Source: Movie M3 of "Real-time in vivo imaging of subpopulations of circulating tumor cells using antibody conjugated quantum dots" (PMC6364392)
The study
The authors grow tumours of human pancreatic cancer cells (BxPC3, expressing a fluorescent protein) on the earlobes of nude mice, and use multiphoton microscopy in the living, anaesthetised animals to film tumour cells in nearby blood vessels. Antibody-coated quantum dots injected into the tail vein label chosen subpopulations.

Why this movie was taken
To test whether the system is sensitive enough for a rare subpopulation, cells carrying the surface marker CD133. Green is GFP in the tumour cells; red is anti-CD133 quantum dots (Qdot 705). Single panel, a blood vessel near the tumour. The paper indicates that no vessel dye was used for the matching figure, so the origin of the diffuse red band is not stated. Video rate, about 33 ms per frame; the printed clock runs from 1.799 to 2.666 s. Scale bar 20 µm.

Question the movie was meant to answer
Can cells with green and red signals be detected in the vessel, and if so, how do their position and colours behave from frame to frame?

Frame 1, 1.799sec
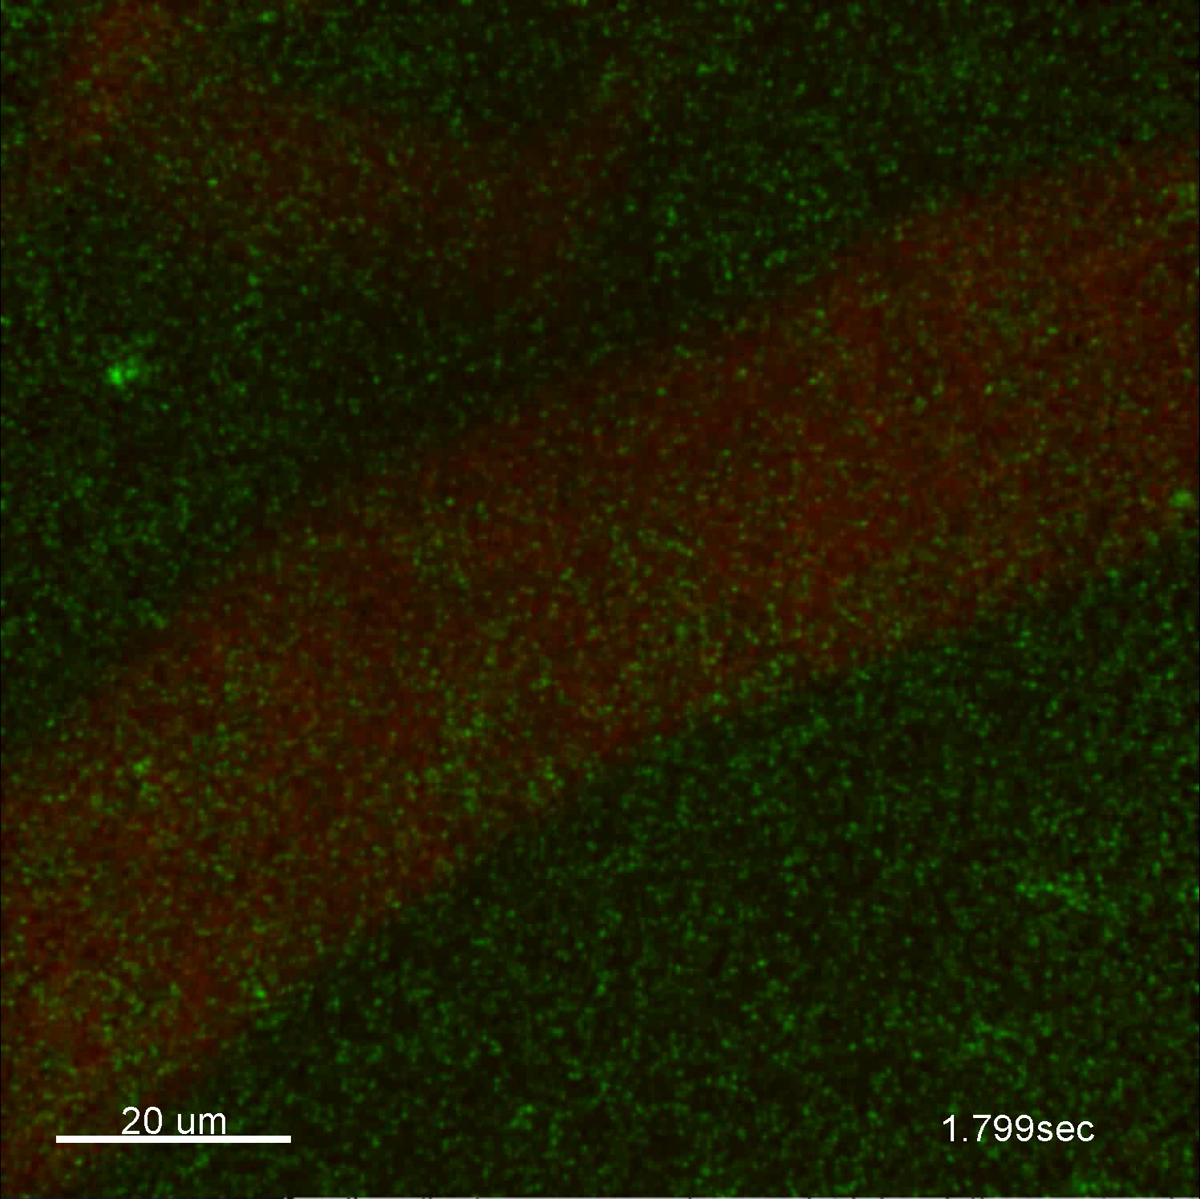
The system is a small blood vessel near a pancreatic tumour in a living mouse ear. Its endothelial wall encloses plasma and blood cells, and a tumour cell that has entered the circulation would be carried among them. BxPC3 cells would report their tumour origin by GFP. The few that carry CD133, a surface protein linked in other work to stem-like tumour cells, should also bind the antibody-coated quantum dots. A CD133-positive circulating cell should therefore carry both signals and move as one body. In vessels of this size, blood often flows at hundreds of micrometres per second or more, so a freely carried cell may remain in view for only a few frames, whereas one held at the wall would stay.

At present the lumen holds no recognisable tumour cell. The quantum-dot channel fills a band about 30 µm wide, a calibre that would fit a venule, without any cell-sized concentration. A second, dimmer branching band beside it shows the same diffuse signal, while the tissue between stays dark. The signal therefore follows vessels, as unbound dots in plasma would, but its source is not established. The GFP channel is mostly scattered noise inside and outside the vessel. One brighter spot beside the vessel is only a few micrometres across, too small to call a whole cell, and could be autofluorescence.

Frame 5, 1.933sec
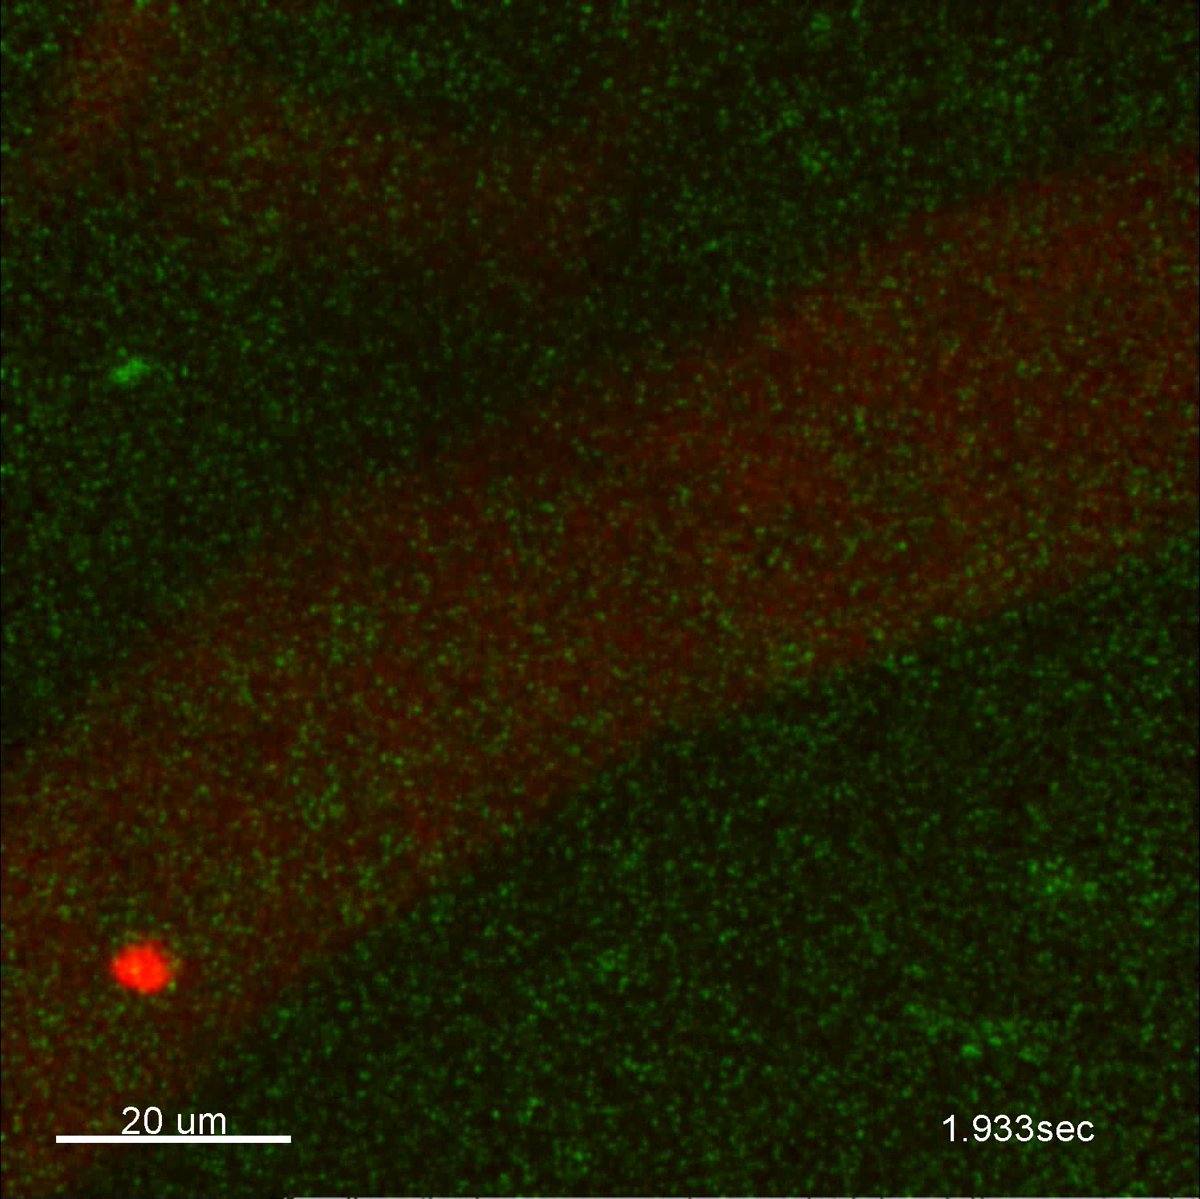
Blood flow has now carried a strongly quantum-dot-positive body into this stretch of vessel. It was absent at 1.833 s, entered at the lumen's end at 1.866 s, and now advances about 8.5 µm per frame, or roughly 255 µm/s. That pace fits free transport by plasma. Leukocytes rolling on ear-lobe venule walls in other work average about 57 µm/s [PMC7700516], so sustained adhesion is unlikely. The body travels inside the lumen, clear of the nearer wall, and its path shows which way blood flows here.

Its compact signal, far brighter than the lumen, would fit many anti-CD133 dots bound to one cell surface. However, it is only about 5 µm across, small for an intact tumour cell; circulating tumour cells from patients have median diameters of about 7.5–12 µm [PMC7782084]. The imaging plane may cut only part of a cell, or this may be a fragment, a dot-laden leukocyte or a dot aggregate. GFP over the body is barely above noise, so tumour origin is not yet shown.

Plasma probably also carries a fainter particle without dots: a GFP-channel speck near the far side of the lumen advances 5–6 µm per frame from 1.799 to 1.899 s, then fades. It could be tumour debris or an autofluorescent blood cell.

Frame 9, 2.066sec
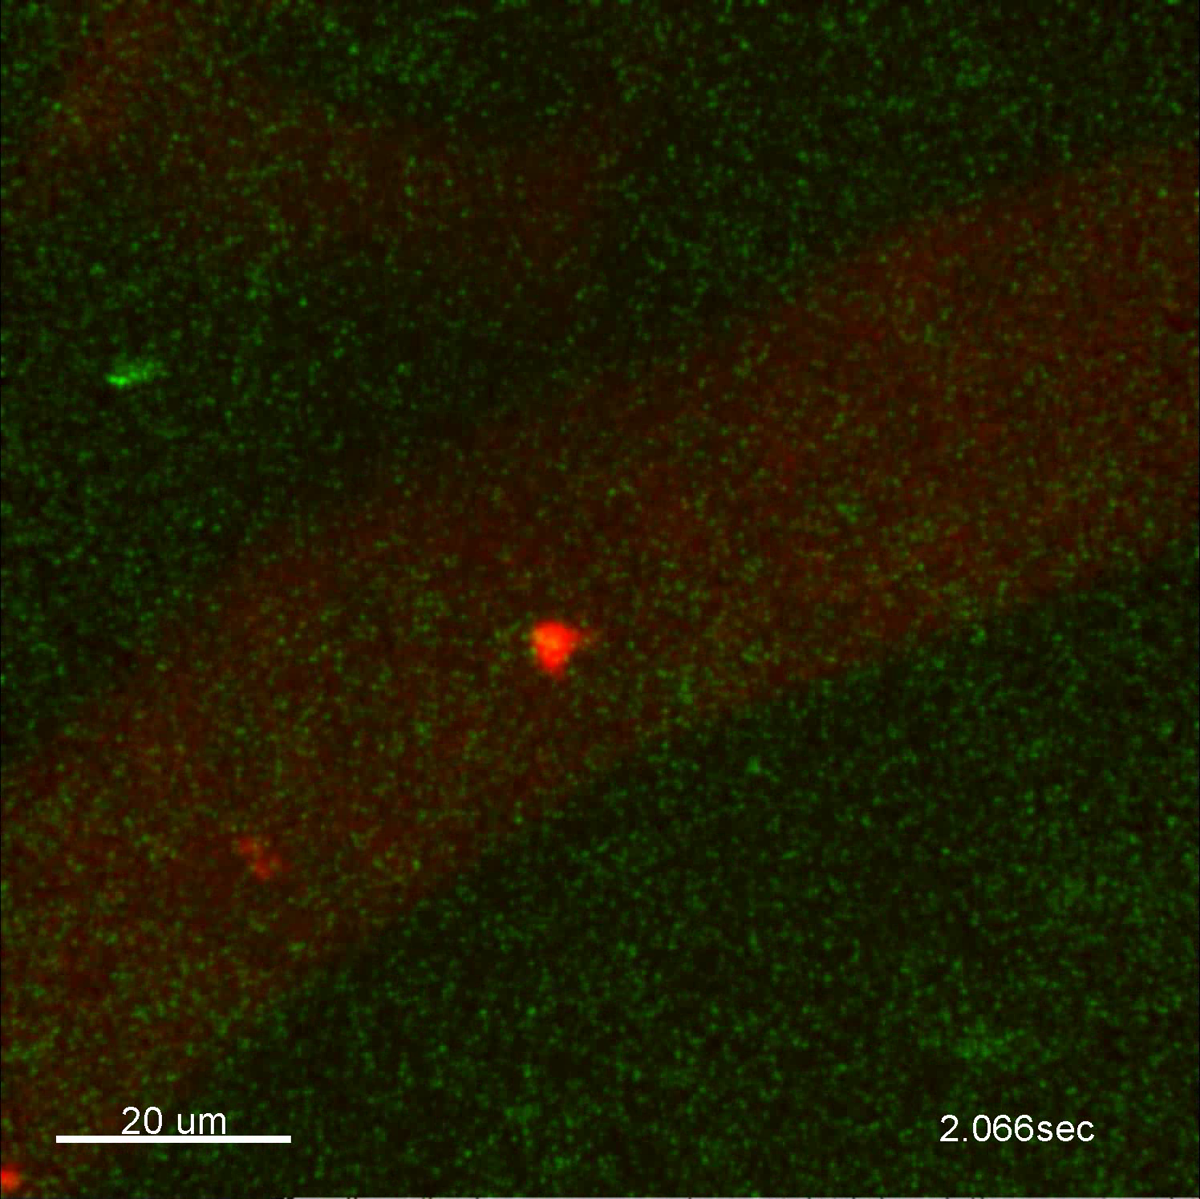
Plasma is now carrying a procession of quantum-dot-positive bodies through the vessel. The first has sped up from about 255 to 330–340 µm/s and advances about 11 µm per frame, keeping roughly 10–12 µm from the nearer wall without a pause. Its outline changes from round to oval to wedge-shaped, consistent with tumbling or deformation in shear, though scanning a moving object also distorts it.

A dimmer second body appeared at 1.999 s and follows almost the same projected path at about 14 µm per frame, near 410 µm/s. It is probably at another depth, in faster flow, and may carry fewer dots or lie farther from focus. A bright third body is just entering.

The first body shows a small GFP-channel patch about 2 µm across at 1.999 s and again at 2.066 s, roughly three times the lumen level, but nothing at 2.033 s. Two such coincidences are unlikely to be noise. The body could be a tumour fragment or a thinly cut tumour cell that shows its GFP only in some orientations, but autofluorescence is possible and tumour identity remains unproven.

Three arrivals within 0.2 s seem frequent for rare, independently shed CD133-positive cells; a broken-up cluster, labelled leukocytes or dot aggregates remain possible.

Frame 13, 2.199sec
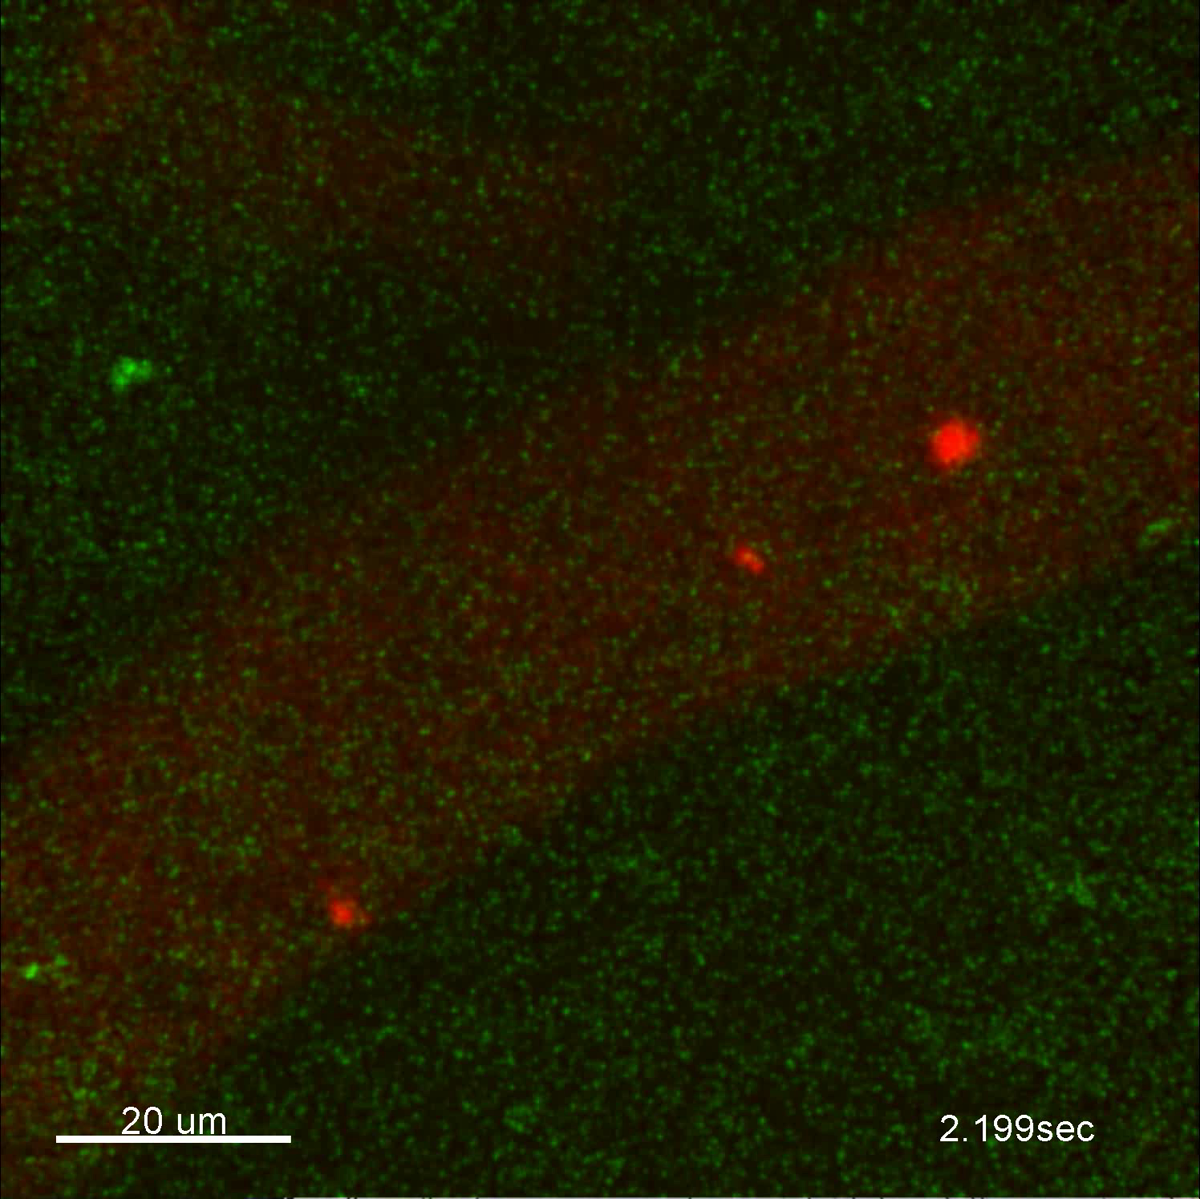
Blood flow carries all three quantum-dot-positive bodies onward at different speeds, as expected when plasma shears between slow layers near the endothelium and faster layers deeper in the lumen. The first averages about 285 µm/s. The second, about 365 µm/s, closes their gap from roughly 31 to 20 µm, supporting a faster streamline. The third, now at about 245–250 µm/s, skims within 2–3 µm of the nearer wall without stopping, so firm adhesion is unlikely.

The apparent standstill from 2.133 to 2.166 s is a repeated image, since even the noise matches, and a double-length jump precedes it. Allowing for that, the first body slows from about 340 to 250 µm/s and the second from about 415 to 320, while the third, farther upstream, hardly changes. The lumen widens from about 29 to 33 µm downstream. If its depth grows too, mean flow speed should fall by about a fifth, which explains this better than a shared drop in flow.

The changing separation argues against a tethered cluster. The second body becomes more compact and brighter, probably nearing focus, but at 2–3 µm it looks more like a fragment or aggregate than a whole cell. The first body's GFP patch has not returned.

A GFP-channel particle without dots also drifts along the nearer wall at about 200 µm/s, and a brighter one appears at the upstream end at 2.199 s. These could be tumour debris or autofluorescent blood cells.

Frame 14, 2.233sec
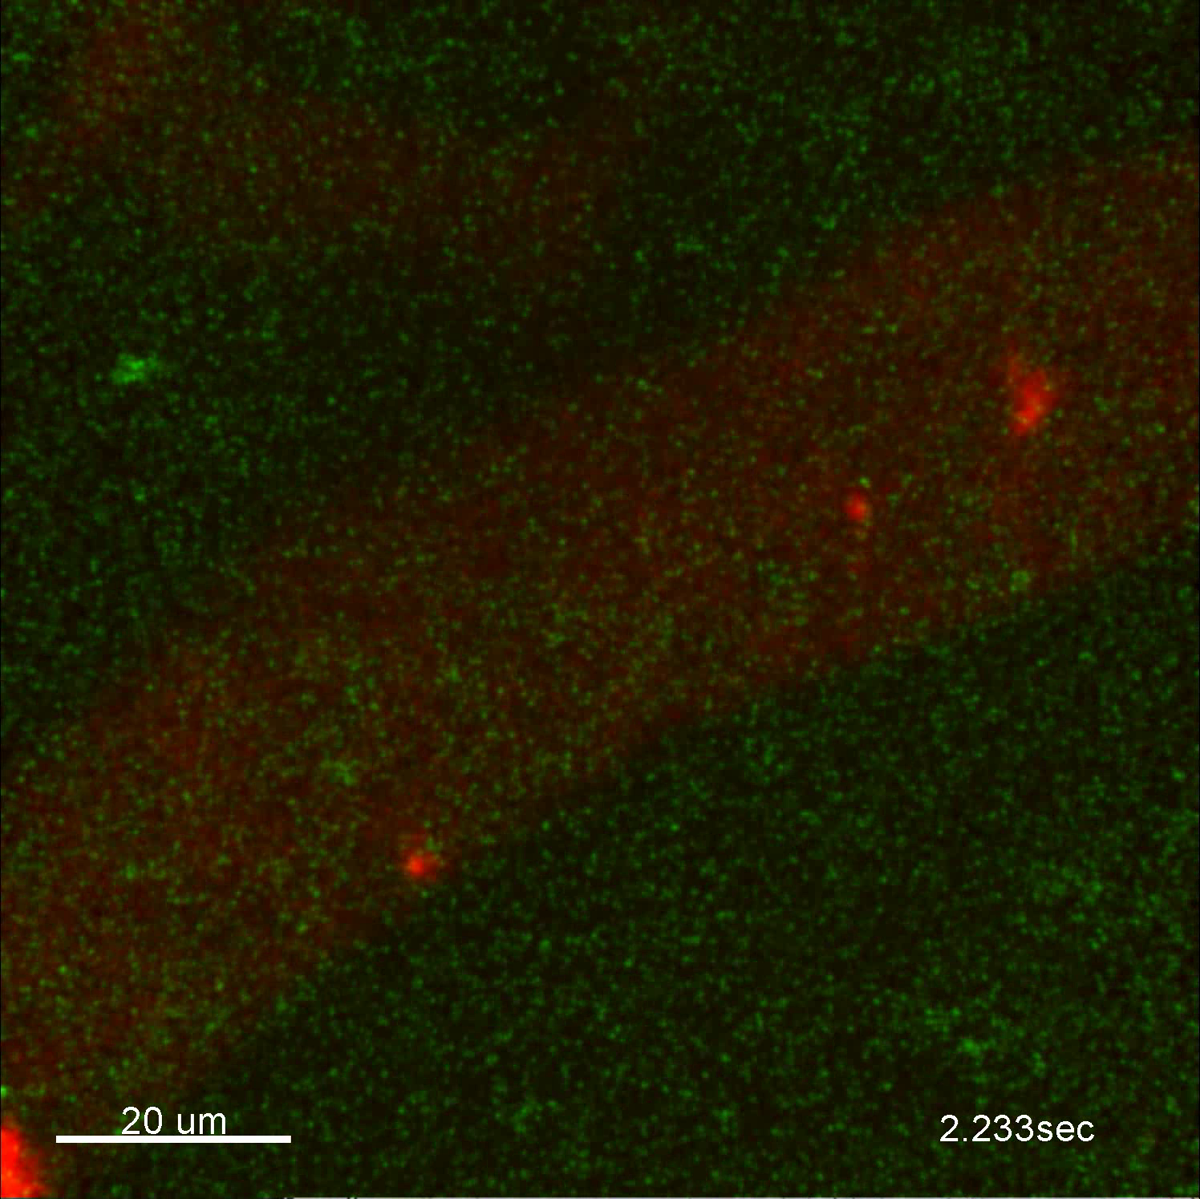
The vessel carries another labelled body into view while the first three slow a little further. They now travel at about 225, 305 and 230 µm/s, only 4–10% below their previous step, so this interval alone is close to measurement error. The first two have been slowing since 2.066 s as they enter the wider downstream stretch. The second body still gains on the first, narrowing their gap to about 17 µm.

The first body changes from compact and round to dimmer, irregular and about 7 µm long. It is probably tumbling or leaving focus, and its uneven outline would fit a deformable cell or a loose clump of dots.

The newcomer, at the upstream end of the lumen, is intensely quantum-dot-positive. Its visible part already spans about 4 × 7 µm, so it could be cell-sized, but its GFP channel does not rise above the lumen. None of the four bodies carries GFP above noise in this interval.

The GFP-channel particle without dots keeps skimming within 2 µm of the nearer wall at about 150 µm/s, well above rolling speeds, and another advances mid-lumen at about 310 µm/s. Both move with the flow, so they are probably real blood-borne particles.

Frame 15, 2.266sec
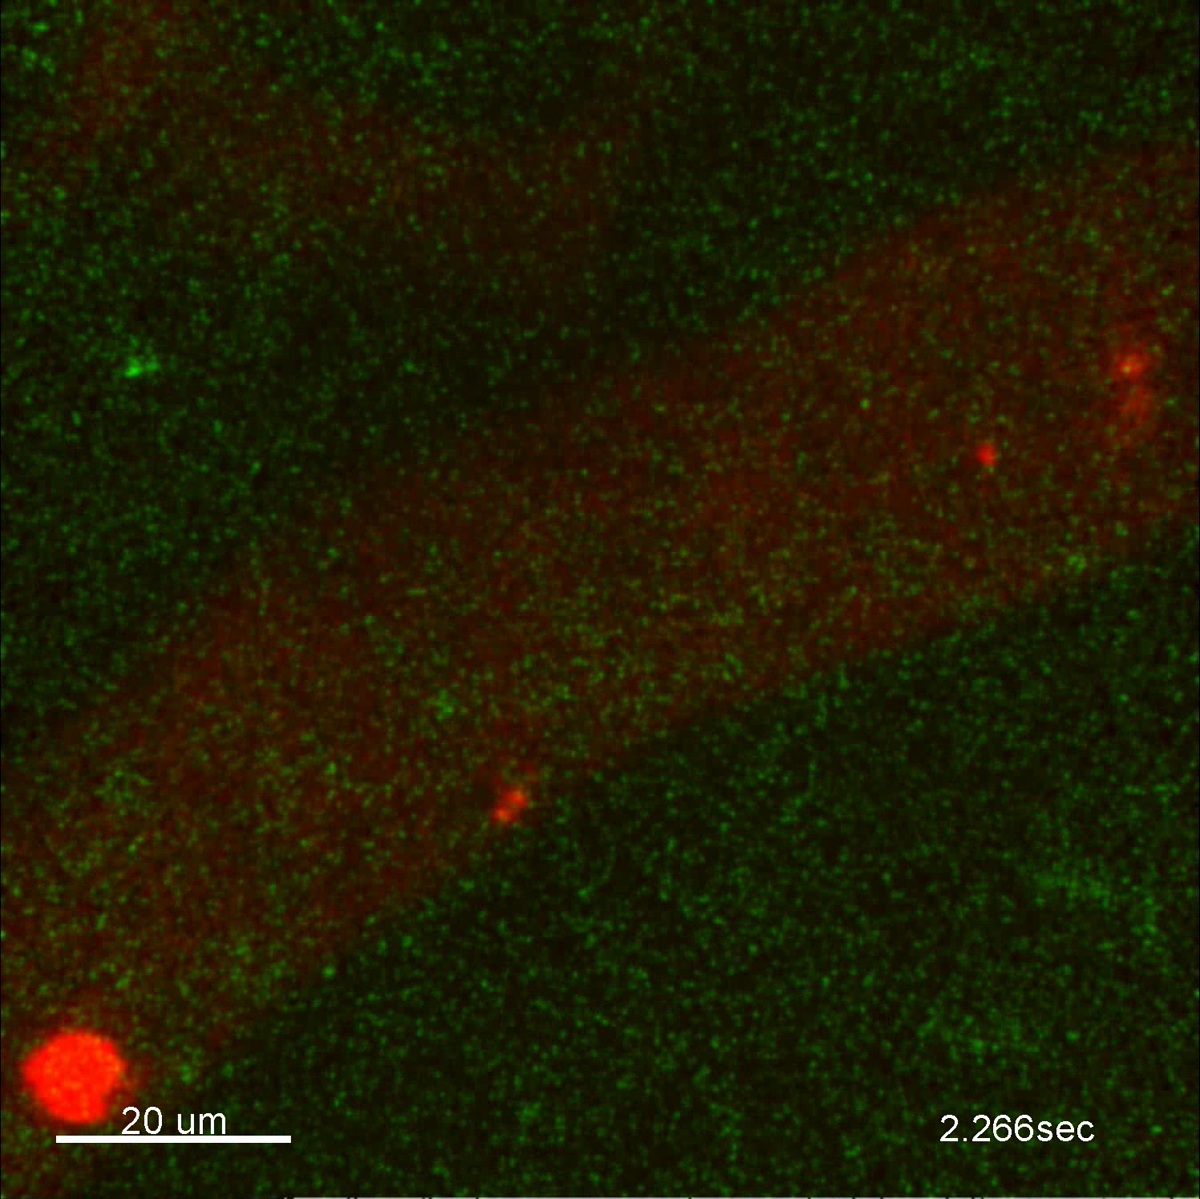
Blood flow has delivered a plausibly whole cell: the newcomer is now fully inside the lumen, round and about 8–8.5 µm across. It advances at roughly 300 µm/s, so it is being carried freely. Its size fits a mouse leukocyte, a small circulating tumour cell, or an off-centre slice through a larger one. The dot signal fills its whole profile, whereas a purely surface label might leave a rim; internalised dots are possible, though thick optical sectioning or saturation could also fill it. Its GFP channel stays near the lumen's noise level despite saturated dot signal. The dots themselves therefore spill little into that channel, and tumour origin is unproven.

The three smaller bodies speed up together to about 270, 355 and 280 µm/s, each by about a fifth, although they lie at different places in the lumen. A brief surge in flow could do this, as could uneven frame timing, which a repeated image has already shown. The first body shows two patches about 4 µm apart, fitting a tumbling clump or an unevenly labelled cell.

The GFP-channel particle without dots continues along the nearer wall at about 150 µm/s and does not share the surge, which shows the limits of reading flow from so few bodies.

